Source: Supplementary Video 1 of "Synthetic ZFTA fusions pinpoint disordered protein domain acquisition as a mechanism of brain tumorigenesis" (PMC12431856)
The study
The authors study ZFTA–RELA (ZR), a gene-fusion protein found in most ependymomas of the brain cortex. They express tagged versions in cultured cells and mice and examine where the protein sits, how it behaves and what it does to gene activity and tumour growth.

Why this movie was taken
It is part of the basic description of unmutated ZR in living cells. Human U2OS cells express ZR tagged with EGFP (G-ZR); EGFP is the only marker described. Lattice light-sheet volumes were taken every 30 s for 30 min (0.3 µm steps), deconvolved and rendered in 3D with ParaView. It is a single panel with an axis symbol in the lower left corner. The first frame is a wide view in blue and green, the last a close-up in green; the paper does not explain the colours, which are probably display settings for the one signal. Changes in apparent size between these views may come from the camera. No clock or scale bar is visible in the two frames seen, and how video frames map to time points is not stated.

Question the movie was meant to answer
How is the G-ZR signal arranged in a living cell, and does that arrangement change over time?

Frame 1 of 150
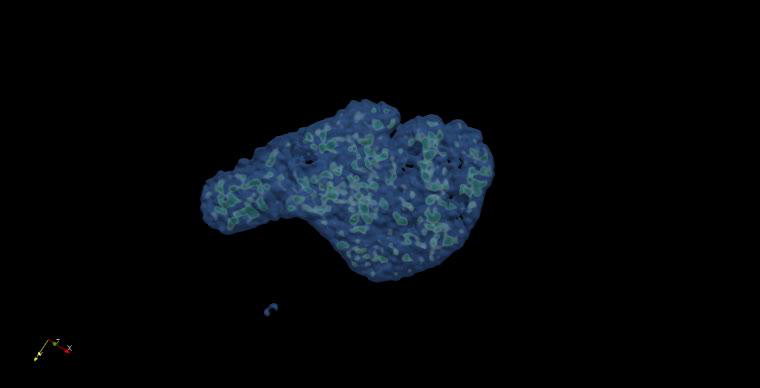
The G-ZR fusion protein most likely fills the nucleus of this U2OS cell, with many local concentrations set in a weaker, continuous pool. In other work, ZFTA's zinc fingers bring the fusion to DNA, while the RELA part supplies NF-κB's activation domain, which recruits transcriptional coactivators. Normal RELA is held in the cytoplasm by IκB until a signal frees it; the fusion is known to enter the nucleus without that signal and drive tumour genes. Disordered regions in such activators can also attract one another, so the protein may gather into condensates on chromatin.

Here the stronger signal forms dozens of small patches, some rounded and separate, others joined into irregular clusters, spread through the main body and its side lobe. The protein is therefore unevenly distributed from the start, though the apparent edges of patches depend on the rendering threshold. Small gaps may be regions that exclude G-ZR, possibly nucleoli, or just signal below threshold. Without a DNA or envelope marker, the nuclear identity and the reason for the lobed outline remain inferences.

One still cannot separate liquid-like condensates from stable assemblies on chromatin. The 30-minute series asks whether these patches persist, move, fuse or dissolve.

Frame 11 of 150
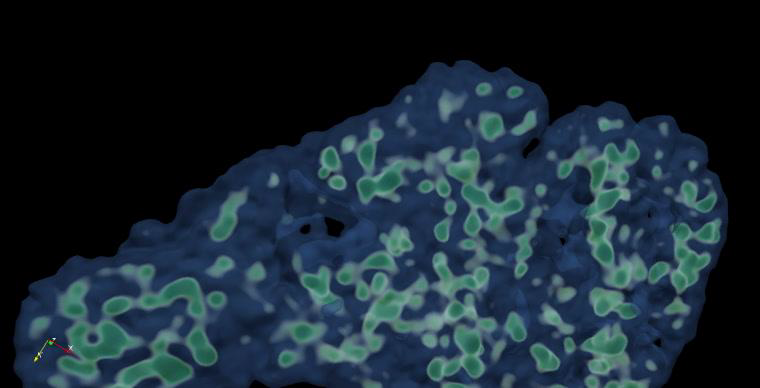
The G-ZR assemblies do not visibly rearrange over this interval. As the view closes in, the same patches keep their shapes and neighbours, including the looped group in the side lobe, the chain through the main body and the branched cluster near the opposite edge. The fusion and splitting expected of fluid droplets are not seen, but this is weak evidence for stability, since the movie may be showing a single time point during the zoom.

The closer view does refine the architecture. G-ZR forms small, roundish bodies alongside larger, branched ones, apparently lying within the weaker pool. Freely relaxing droplets would tend to round up, so the irregular forms could reflect protein bound along chromatin, or neighbouring condensates too close to resolve. The threshold can also merge separate bodies into one. The larger gaps among the patches contain little G-ZR and might be nucleoli, though nothing here marks them.

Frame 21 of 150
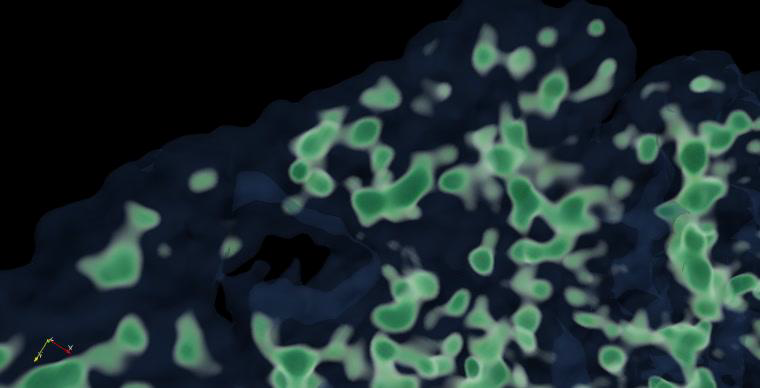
The G-ZR assemblies now remodel, while the larger arrangement they belong to persists. Early in this interval the pattern changes in one abrupt step: a rod-like body becomes wedge-shaped with a bulb at its tip, a faint patch in the upper bulge is replaced by two bridged bodies, and a hooked body near the far edge separates into two. The long chain remains recognisable but looks more continuous. The shapes then hold while the view closes in, so this is probably one advance to a new time point, perhaps 30 s, followed by a pause.

This weakens the earlier impression of stability. Partial fusion and splitting of condensates, chromatin motion or small nuclear movements could all contribute; one step cannot show whether bodies truly merged or crossed the threshold.

The central gap also enlarges in that step, so G-ZR there falls below threshold, perhaps around a nucleolus or envelope fold. The gradual dimming of the weaker pool follows the zoom and is probably display-related, not loss of protein.

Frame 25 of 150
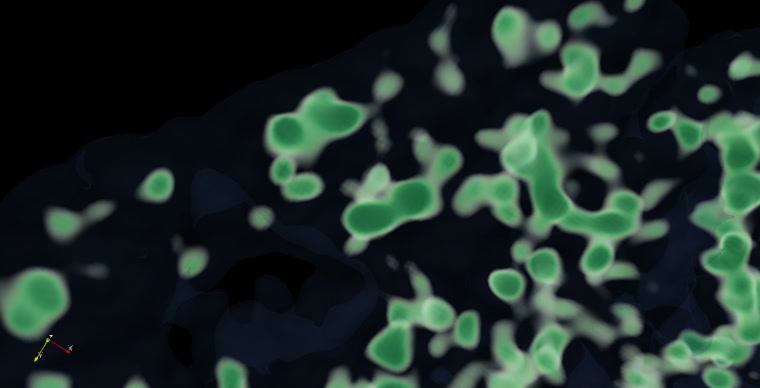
The G-ZR assemblies remodel again in a single abrupt step, probably the next time point, and then hold their shapes as the view closes in. Several changes are toward compaction: the loop of small bodies above the central gap becomes one thick, two-lobed mass, and the wedge toward the side lobe becomes a rounded body, with its former bulb now apparently a separate patch. In the branched cluster, a continuous bar now links bodies that were only loosely joined, while small round bodies lie apart beneath it.

The weaker pool keeps much the same outline, including the gap, so movement of the whole nucleus is a poor explanation. Local coalescence and rounding fit mobile condensates better than a rigid scaffold. Still, the long chain survives, perhaps because chromatin tethers it. With steps this coarse, true fusion cannot be told from neighbours drifting close or bridges rising above threshold.

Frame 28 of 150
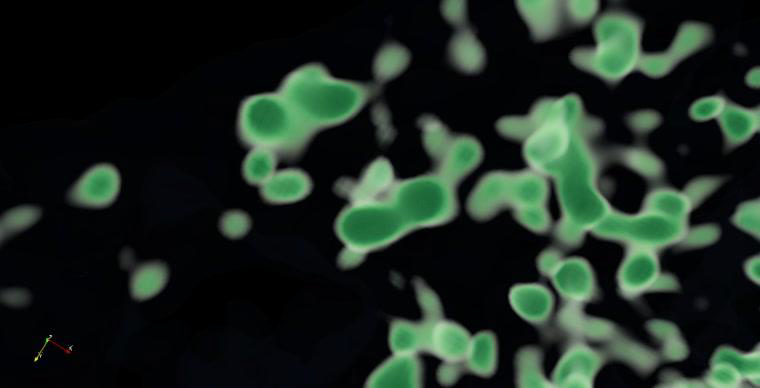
The G-ZR assemblies do not visibly rearrange here: every body keeps its shape and neighbours as the view closes in, so the movie is probably still holding the same time point. That says nothing yet about how long an assembly lasts. The weaker pool fades almost out of sight while the dense bodies stay equally strong, which fits the display change suspected earlier better than protein leaving the pool.

The closer view qualifies the coalescence I described. The two-lobed mass above the gap still seems to hold two concentrated cores within a shared, weaker envelope, and a pale neck joins one round body to the bar of the branched cluster. If shading follows concentration, G-ZR is densest in separate centres linked by thinner material. These could be condensates caught partway through merging, neighbours held apart by chromatin, or close bodies whose blurred edges overlap; a single time point cannot decide.

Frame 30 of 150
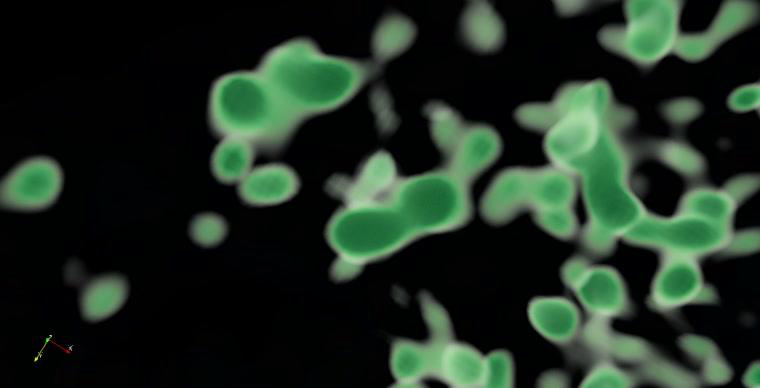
The G-ZR assemblies still do not rearrange: each dense body keeps its shape, neighbours and connecting necks as the view closes in, so the movie is probably holding the same time point and this adds nothing about how long they last. The weaker pool is now no longer displayed, completing the earlier fade while the dense bodies keep their strength. The dark space between them should therefore not be read as nucleoplasm free of G-ZR.

The closer view suggests that joined bodies differ in how continuous they are. In the two-lobed mass above the gap, paler material separates the dense cores, whereas in the dumbbell-shaped body beside it the dense interiors nearly meet across a slight waist. These could be different stages of coalescence, or simply different spacing of chromatin-bound clusters blurred together. Only later time points could show whether such waists fill in, persist or break.

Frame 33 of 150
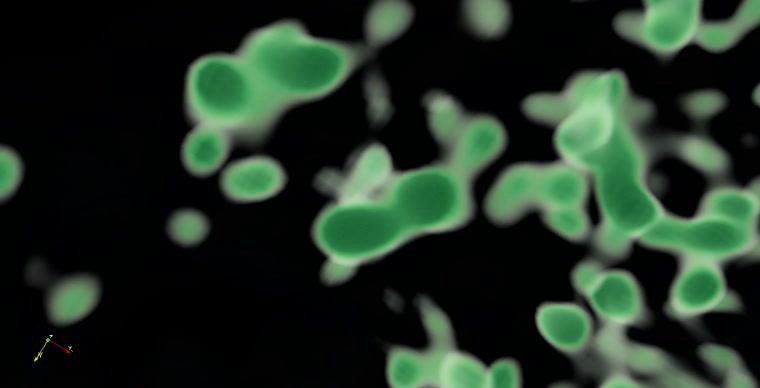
The G-ZR assemblies still hold their shapes, so the movie probably remains on the same time point and says nothing more about their lifetime. In the two-lobed mass the paler bridge between the dense cores persists, and the waist of the dumbbell-shaped body neither fills in nor narrows. These are not signs of arrested merging, because biological time has probably not advanced.

The nearer view does help to separate real junctions from overlap. Beneath the two-lobed mass, the small round body and its oval neighbour seemed to touch, but a dark gap now opens between them smoothly as the view closes in. This is more likely a perspective effect of bodies lying at different depths than a droplet splitting. The round body stays joined to the larger mass by pale material, which could be a real G-ZR bridge or blurred signal. Some apparent contacts elsewhere may likewise be neighbours at different heights in the nucleus.

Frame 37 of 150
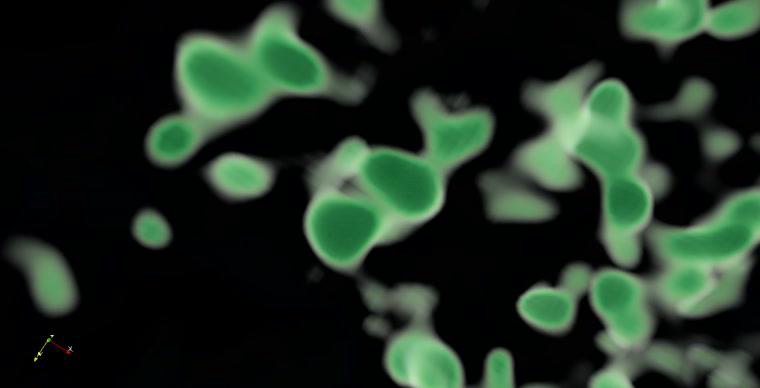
The G-ZR assemblies remodel in another abrupt step, probably a new time point, and then hold their shapes. This time several links loosen. In the dumbbell-shaped body, the dense interiors that nearly met now lie as two rounder cores on either side of a pale seam, and a gap opens between the upright body of the branched cluster and the bar it had joined. The three-lobed body beside it gives way to a fainter wedge and a separate patch.

The two-lobed mass keeps two cores while a notch forms between them, and the small round body stays attached by a broader pale neck. Contact between assemblies therefore looks reversible, which tempers the trend toward coalescence I suggested earlier. The dumbbell's core centres are no farther apart than before, so its seam means either that the material between them thinned or that the pair turned in depth and one core's pale rim now crosses the other. Condensates tethered to moving chromatin could touch and part without mixing, though partial fusion and splitting, or threshold crossing, remain possible. The large neighbours persist while their links and outlines change.

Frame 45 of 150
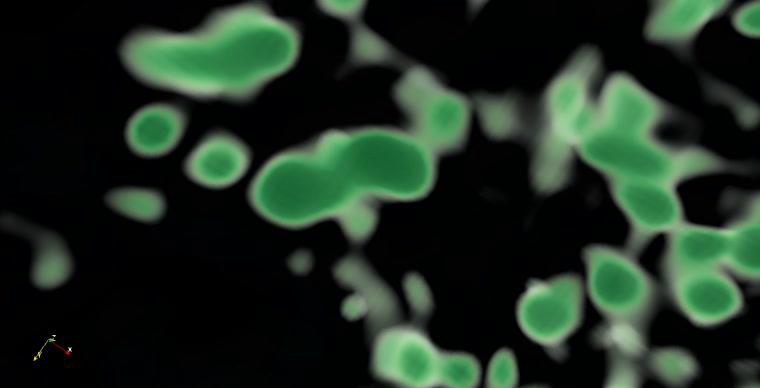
The G-ZR assemblies hold their shapes for most of this interval, then remodel in one abrupt step, probably a new time point. In the dumbbell-shaped body, dense protein now runs across the former pale seam, leaving only a waist. The two-lobed mass becomes one elongated body with a continuous interior, while the small round body loses its pale neck to it and stands alone. The oval neighbour rounds up and gains a denser core.

Joining and separation in the same step argue against a uniform brightness change and strengthen the case that contacts are dynamic. The filled seam could be coalescence, but the core centres end up about a quarter farther apart in the view, not closer as merging droplets would. The pair may have turned to lie more across the view, exposing a junction that was there already, or protein may have gathered between cores that stayed apart. Neither joined body has become a sphere; chromatin tethers might slow relaxation, or the cores might simply lie closer than the microscope resolves. Whether the waist fills or reopens will help decide.

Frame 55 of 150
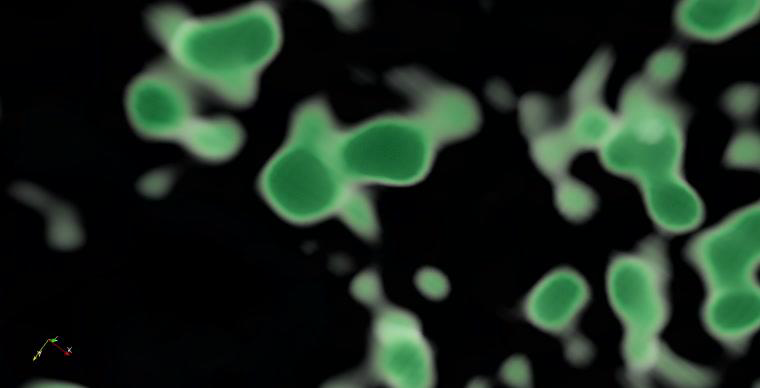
The G-ZR assemblies hold their shapes for most of this interval, then rewire in one abrupt step, probably a new time point. In the dumbbell-shaped body, the dense bridge thins to a pale neck between two rounded cores, so the waist reopens. The core centres keep nearly the same spacing, so the change is in the material between them rather than in the cores swinging apart, unless they moved in depth. This weakens my reading of the filled seam as coalescence: the cores may have fused only partly, or G-ZR may have filled the space between them for a while.

Other contacts form at the same time. Pale material now links the small round body to both its oval neighbour and the elongated mass, which is shorter. In the branched cluster, two chain bodies share a dense neck but lose their thin link to the adjoining pair, whose interiors become continuous.

Fully fused droplets seldom part spontaneously, so dense cores that persist while exchanging partners fit sticky clusters on moving chromatin, though active remodelling could also pull them apart. Depth and threshold effects could still make or break the thinnest links.

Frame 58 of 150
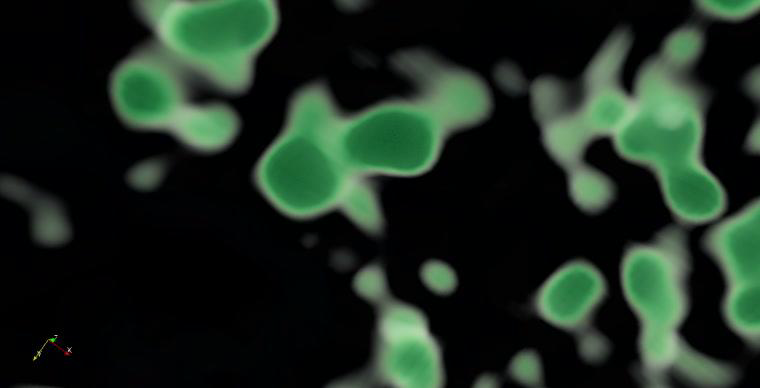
The G-ZR assemblies do not visibly rearrange here. The dumbbell-shaped body keeps its two cores and pale neck, and the branched cluster keeps its dense link as the view closes in, so the movie is probably holding the same time point. The persistence of these contacts therefore says nothing about how long they last.

The held view does show that G-ZR is not equally concentrated everywhere. If shading follows concentration, the larger bodies and the round body beside the elongated mass have dense interiors, while the smallest bodies and the arms projecting from the dumbbell stay pale throughout. In simple phase separation, small and large droplets would have nearly the same internal concentration, so this difference might suggest clusters holding different amounts of protein, perhaps set by the number of chromatin binding sites. Blur offers an equally good explanation, because bodies near the resolution limit look dimmer than they are. The pale arms could be thin G-ZR strands along chromatin or small bodies blurred together.

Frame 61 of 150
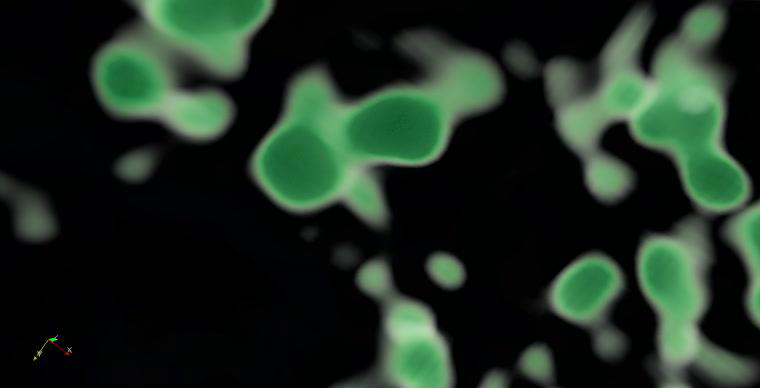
The G-ZR assemblies do not visibly rearrange. The dumbbell-shaped body keeps its two dense cores and pale neck, and the chain bodies keep their shared dense neck, while the whole group enlarges and shifts smoothly with the view. The movie is therefore probably still holding the same time point, and this adds nothing about how long the contacts last.

One comparison bears on the uneven concentration noted earlier. The round body beside the elongated mass has a dense core, whereas its oval neighbour and the rounded end of the dumbbell's far arm, only somewhat smaller, stay pale. If shading follows concentration, size-dependent blur may not explain the whole difference, and some clusters may hold less G-ZR, perhaps because fewer binding sites or partner proteins retain it there. Differences in depth or in how the rendering passes through each body could still produce the same contrast.

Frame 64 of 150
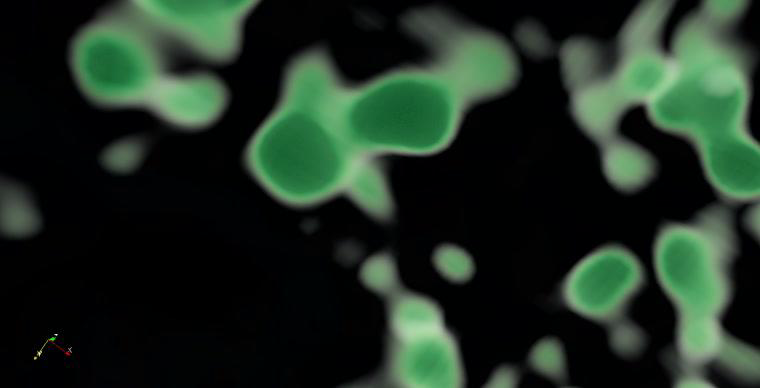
The G-ZR assemblies do not visibly rearrange. The dumbbell-shaped body keeps its two dense cores, pale neck and arms, and the chain bodies keep their shared neck, while everything enlarges and spreads smoothly with the view. The movie is probably still holding one time point, so the persistence of these contacts still says nothing about their lifetime.

The held view does show G-ZR at the low end of its range. Two very faint specks near the dumbbell's lower arm lie roughly in line with the pale round body that caps a neighbouring cluster. They could be small groups of G-ZR molecules strung along chromatin, or perhaps clusters beginning to form or dissolve. They could equally be peaks of the hidden weaker pool that just cross the display threshold. Whether they return in the same place at the next time point would help separate anchored clusters from passing fluctuations.

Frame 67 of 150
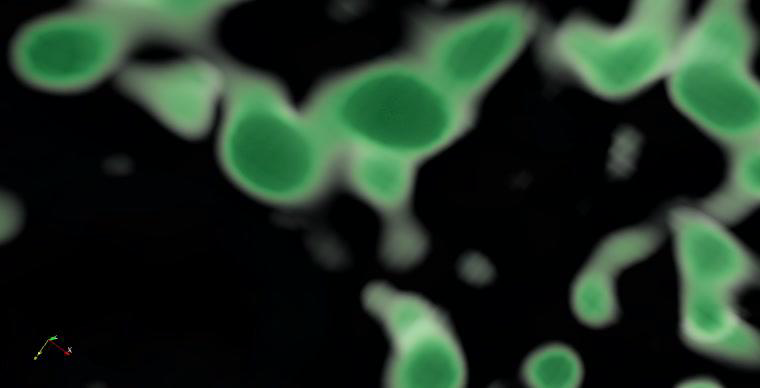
The G-ZR assemblies remodel in one abrupt step, probably a new time point, and then hold. The dumbbell-shaped body keeps both dense cores, now slightly farther apart across a broad, paler bridge. The end of its far arm, pale throughout before, gains a dense interior, and the lower arm becomes a small rounded body attached to one core. Paleness was therefore not a lasting property of that cluster, which weakens my suggestion that a fixed number of binding sites sets its G-ZR content.

Smaller assemblies change most: a round body hanging from the branched cluster is replaced by a faint patch, a dense oval by a thinner, tailed body, while a pale body elsewhere becomes denser. G-ZR may exchange with the surrounding pool or between clusters, with larger cores lasting longer, though movement in depth could mimic gain and loss. Two faint smears lie near the earlier specks, tentatively favouring anchored sites over random fluctuations.

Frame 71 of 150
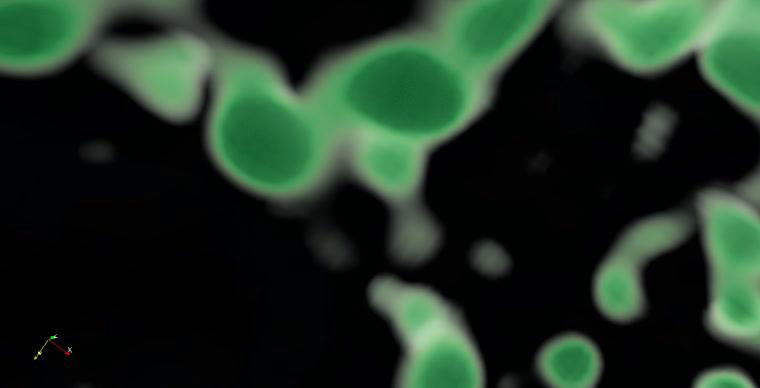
The G-ZR assemblies do not visibly rearrange. The dumbbell-shaped body keeps its two dense cores and broad bridge, and even the faint patches hold their shapes as the view closes in. The movie is therefore probably holding one time point, and the survival of these faint patches does not yet show that they are anchored.

The held view does bear on why some bodies are pale. The isolated round body has a dense interior, while the wedge beside the dumbbell is broader but pale throughout. Size-dependent blur alone therefore fits poorly, unless the wedge is thin in depth. It may be a loose G-ZR cluster gathering or dispersing along chromatin, whereas the round body is more compact, as a condensate would be. Below the dumbbell, signal falls stepwise from dense core to small attached body to faint bulb, so G-ZR seems to accumulate in graded amounts. The ribs across the faint elongated patch are probably voxel sampling, not stacked clusters.

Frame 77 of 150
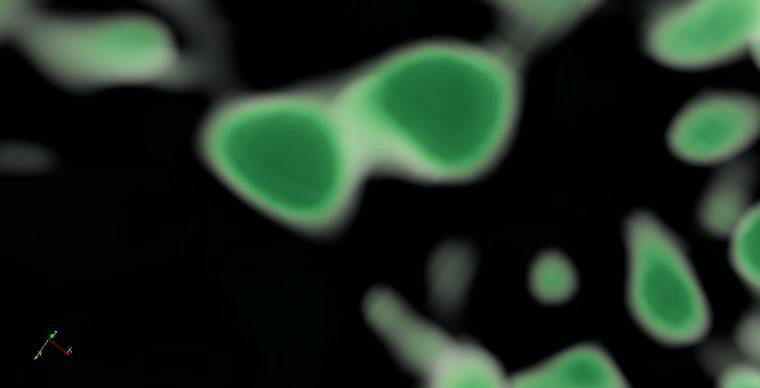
The G-ZR assemblies remodel again in one abrupt step after a hold, probably at the next time point. The cores and several neighbours also shift together, so this part of the nucleus has probably moved. The dumbbell-shaped body keeps two dense cores at nearly the same spacing, but the bridge between them becomes narrower and paler. The far arm shrinks to a faint wisp and the small attached body disappears; allowing for the shared shift, the bulb below it probably remains as a detached smear.

Elsewhere, G-ZR appears to accumulate. The curved, tailed body becomes a teardrop with a dense core, and the wedge beside the dumbbell is replaced by an elongated body with a denser end. A faint speck below the dumbbell gives way to a brighter round body, and the faint, ribbed patch to a dense-centred oval, each close to where the shared shift would carry it. This favours clusters refilling at sites that move with the chromatin, although depth movement could mimic it.

Simultaneous gains and losses argue against a uniform brightness change. Large cores again outlast their small neighbours, as expected if small clusters exchange protein or merge, but the cores do not grow clearly enough to show that they absorbed the lost satellites.

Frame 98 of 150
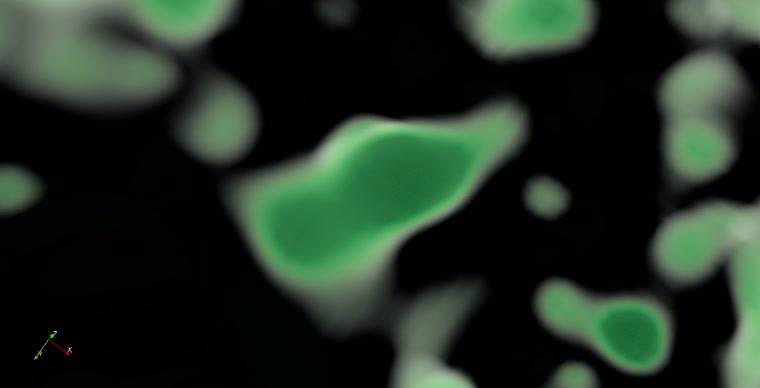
The two dense G-ZR cores of the dumbbell-shaped body now coalesce more convincingly than before. After a hold, one step brings the core centres about a quarter closer, fills the pale bridge with dense protein and broadens the waist; in a second step the interior stays continuous and the centres close a little further. The earlier filled waist formed without visible approach and reopened at the next step, so approach, filling and survival through one further rearrangement better support real merging. The body remains elongated, with a tail and a pale skirt, rather than rounding into a sphere. Slow relaxation or chromatin tethers could explain that, and overlap of cores still too close to resolve is not excluded.

The merged body does not keep growing: it becomes slimmer and its smaller lobe slightly less dense, perhaps through protein exchange or rotation in depth. Its teardrop neighbour first spreads into an angular, two-armed body, then becomes a compact dense core with a paler attached bulb. The nearby small round body is lost in the first step. A barely visible speck elsewhere is then followed by a small round body in nearly the same place, but the merged body shifts by about that small body's width in the same step, so a site fixed to the same chromatin should have moved too; arrival from another depth is equally likely.

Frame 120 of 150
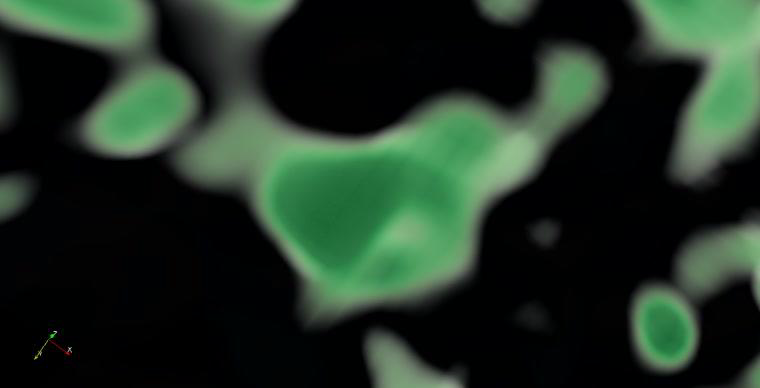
The merged G-ZR body first becomes more uniform, then loosens again without coming apart. Its dense interior becomes one continuous bend with almost no waist, the best support yet for real merging. The body then broadens, and the densest protein is confined to one side, while the other holds less G-ZR around a pale pocket. That pocket lies near the earlier concavity, so the arms may have closed around chromatin or another region poor in G-ZR. Overlapping bodies at different depths could look the same, and the core's straight inner edge makes me cautious.

Contacts also change around it. The tail lengthens into a bulb-tipped arm, and a once-separate neighbour joins by pale material. By contrast, the compact neighbour loses its bulb and becomes a smooth oval, as a small relaxing droplet would. The small round body fades to a smear in the same place, and the only faint speck near it afterwards lies about one body-width away. Protein may have left a small cluster, but it could also have sunk to another depth, and the position is too loose to show an anchored site. Together these changes suggest mobile protein on a constraining, perhaps chromatin, framework.

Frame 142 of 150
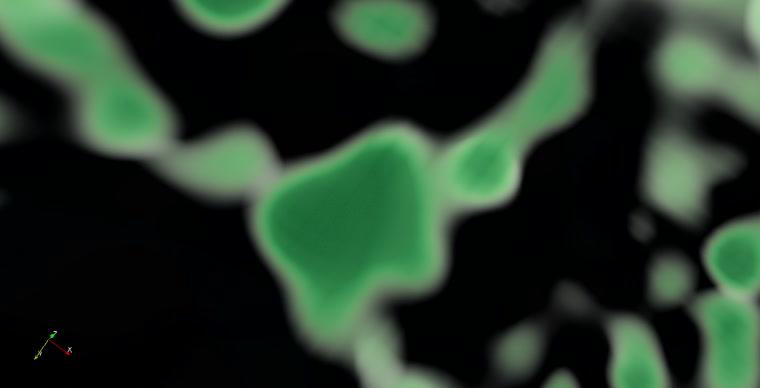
The central G-ZR assembly consolidates again while its surrounding links are rebuilt, over two steps. The pale pocket vanishes and dense protein runs through a two-lobed body, then through an angular one with several blunt projections. The dense interior has stayed continuous for several rearrangements, so merging remains the best reading. The body also becomes less elongated, its width rising from about half to about four-fifths of its length in the view, as a merged droplet shortening would, yet its outline stays angular. Chromatin attachments pulling at its edges could explain this, as could slow, gel-like relaxation. My suggestion that the pocket was enclosed chromatin now looks weaker, since it did not last.

The pale neighbour separates from the body, then a similar one bridges it to a nearby chain. On the opposite side, the arm gathers a dense core that ends up as a rounded body on a pale neck, while its bulb becomes a denser, elongated strand. The smooth oval becomes slimmer and tapered, arguing against simple droplet relaxation. Persistent cores with changing partners again fit mobile G-ZR on a moving framework, though depth shifts could mimic some links.

